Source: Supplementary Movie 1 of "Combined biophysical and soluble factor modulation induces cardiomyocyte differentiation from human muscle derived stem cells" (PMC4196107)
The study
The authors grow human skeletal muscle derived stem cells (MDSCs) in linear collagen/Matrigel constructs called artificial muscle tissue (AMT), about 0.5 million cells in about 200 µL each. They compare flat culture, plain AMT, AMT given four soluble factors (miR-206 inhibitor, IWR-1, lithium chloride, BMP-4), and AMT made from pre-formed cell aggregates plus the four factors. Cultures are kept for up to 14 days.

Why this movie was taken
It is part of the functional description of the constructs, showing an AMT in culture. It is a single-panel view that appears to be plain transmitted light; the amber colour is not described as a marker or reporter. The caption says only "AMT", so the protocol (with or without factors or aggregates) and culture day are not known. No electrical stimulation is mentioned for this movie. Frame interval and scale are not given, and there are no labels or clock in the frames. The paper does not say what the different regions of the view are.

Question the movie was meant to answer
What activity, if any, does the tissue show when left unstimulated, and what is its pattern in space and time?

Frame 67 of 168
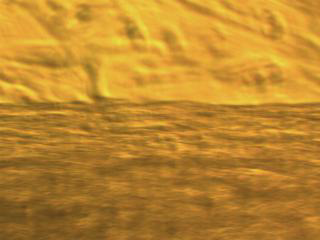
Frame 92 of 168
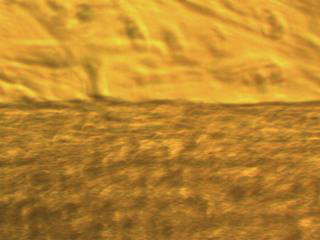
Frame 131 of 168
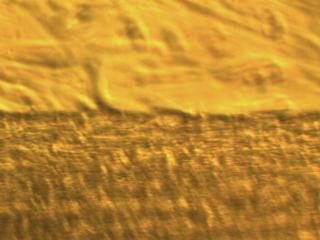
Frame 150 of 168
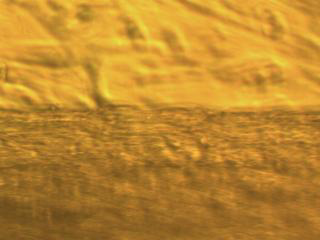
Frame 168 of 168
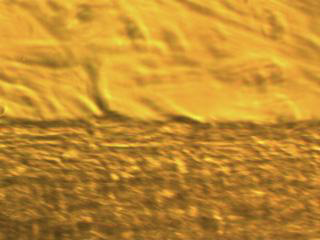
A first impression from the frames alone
A fast outward swing late in recoil looks like a second mechanical event at its own time. Seen: after the pull near frame 139 the edge withdraws, reaching a deep position around frames 144-146. It is clearly further out by frame 148, while lengthwise motion is still returning toward rest, and the next jerk starts at about frame 150. The swing appears as a separate outward step in the kymograph. Smaller or earlier outward returns occur after beats 1, 3 and 11, at differing delays. Inference: tissue on the opposite side of the view may contract later, which would pull this stretch back toward rest and tauten it outward together. Variable delay would suggest weak or intermittent coupling between two active regions. A free sideways vibration is less likely because similar strokes should give similar rebounds. Release of a sticking attachment or medium movement remains possible.

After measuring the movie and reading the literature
Beating muscle strip sometimes swings sideways late
In one movie of a beating strip of lab-grown human muscle, the tissue jumped sideways while relaxing in 8 of 13 beats, most strongly in one; what pushes it, muscle out of view or passive swaying, was not tested and cannot be told from the movies.

The late sideways swing is real; its cause is untested. This strip of muscle pulls lengthwise about 22-25 pixels every 11-13 frames, moving outward with each pull and drifting inward as it recoils. In beat 12 the inward drift ends at frame 146 and the tissue jumps outward 6.4 pixels in one frame and 10 by frame 149, while lengthwise return carries on smoothly. The background stays still to about 0.2 pixels, the jump frame is smeared sideways, and brightness does not change. An uneven frame interval could inflate the step but not create the reversal.

It is the extreme of a spread. A late outward step of at least 2.2 pixels occurs in 8 of 13 beats; only 1 of 13 is as large as beat 12. Sideways rest position also differs between beats while lengthwise rest hardly changes.

The five tracked patches move together without detectable local stretch, so the visible cells appear to be carried. A linear response to the lengthwise stroke reproduces only part of the motion. Against a second independent rhythm, event times and residuals match shuffled beats. Outward steps go with slightly faster lengthwise return, as the first reader predicts, but weakly (r -0.20, p 0.05). The fall is larger when the strip starts further in (r 0.65), as a passive return would be.

In the calcium movie, four regions fire together on 15 beats. Calcium history predicts lengthwise motion (R2 0.82) but almost none of the sideways motion (0.08), and 11 of 14 fast sideways rises have no calcium rise in the cells in view. So in that one recording sideways movement did not follow the cells being watched. Another contracting region would do this; so would a slack strip that sways, or a shaken stage, which that movie cannot exclude. Lengthwise counter-pull at those rises was not significant (p 0.17).

The paper uses the main movie to show spontaneous beating and the second to show synchrony; I found no sideways motion in the passages, Figures 2, 5, 6 and 7, or the supplement text. The same group had reported cells in similar tissue not fully synchronised with their neighbours, so a second active region is plausible but not new in kind. What is left as new is the description of the swing.

I judge passive repositioning about 50%, an off-field contracting region 35-38%, and medium, stage or timing effects the rest. Calcium imaging of the whole strip with a fixed mark, and passive displacement of a non-beating strip, would decide.

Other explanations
1) Second active region off field, about 38%. For: Movie 2 swings without local calcium (11 of 14); outward steps weakly accompany faster lengthwise return, the direction the first reader predicts (r -0.20, p 0.05, 96 frame pairs that are not independent); Movie 2 sideways rises weakly accompany lengthwise movement opposite to the local pull (velocity r -0.30, untested for significance); same group reported unsynchronised cells. Against: event-triggered Movie 2 counter-pull not significant (-0.6 px, p 0.17); no own clock in the main movie (p 0.82) or Movie 2 (p 0.93); residual spectrum no better than shuffled beats (p 0.57); no local strain.
2) Slack strip rolling, buckling or sticking, about 35%. For: multi-valued rest positions, fall larger from deeper start. Against or missing: no view of an attachment letting go.
3) Free vibration, about 15%. For: autoregressive fit to Movie 2 gives lightly damped poles near 28 kept frames, on smoothed data only. Against: main-movie poles are strongly damped.
4) Medium or stage disturbance, under 10%. Dish background static in the main movie; specks drift each beat without settling cause; stage motion open in Movie 2.
5) Frame timing: may enlarge the step at 147, cannot create the reversal.

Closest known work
Nearest: PMC3984572 (passages opened), same group, human MDSC engineered muscle; calcium transients both synchronised and not fully synchronised with surrounding cells within one tissue. Same: tissue type, asynchrony. Left as new: only the description of a late sideways swing at variable delay, and of sideways motion unrelated to local calcium; its cause is open.
PMC4160570 (opened): drug-induced aftercontractions during relaxation in rat engineered heart tissue; similar time in the beat, but drug-induced and recorded as contraction from post deflection.
PMC8828044 (opened): one-ended excitation wave in asymmetrically paced heart tissue; no mechanical dyssynchrony found between posts.
PMC4337710 (opened): spontaneous twitching of human myobundles; no such event in the passages read.
PMC3197640 (opened): irregular beating under drugs.

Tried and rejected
Brightness-step edge finder jumped between edges; replaced by texture tracking. Independent clock (p 0.82), residual spectrum (p 0.57), event-delay memory (lag-1 0.21, p 0.16): not above shuffled nulls, low power with 13 beats. Predictors of the outward fall: peak stroke r 0.24, prior position 0.03, beat interval -0.34, starting depth 0.65, outward trough 0.54; -0.90 with next rest position is largely built in. Movie 2: rises not significantly locked to calcium phase (p about 0.21, 14 rises), counter-pull p 0.17, although two large rises showed about -3.5 px and two about -0.5 px; own clock p 0.93. Movie 2 sideways spectral peaks near 21-24 kept frames were not tested against a null. In 8 of 13 beats the last frame before the pull moves outward and away from the pull; this could be a leading region or onset blur and was left out of the argument.

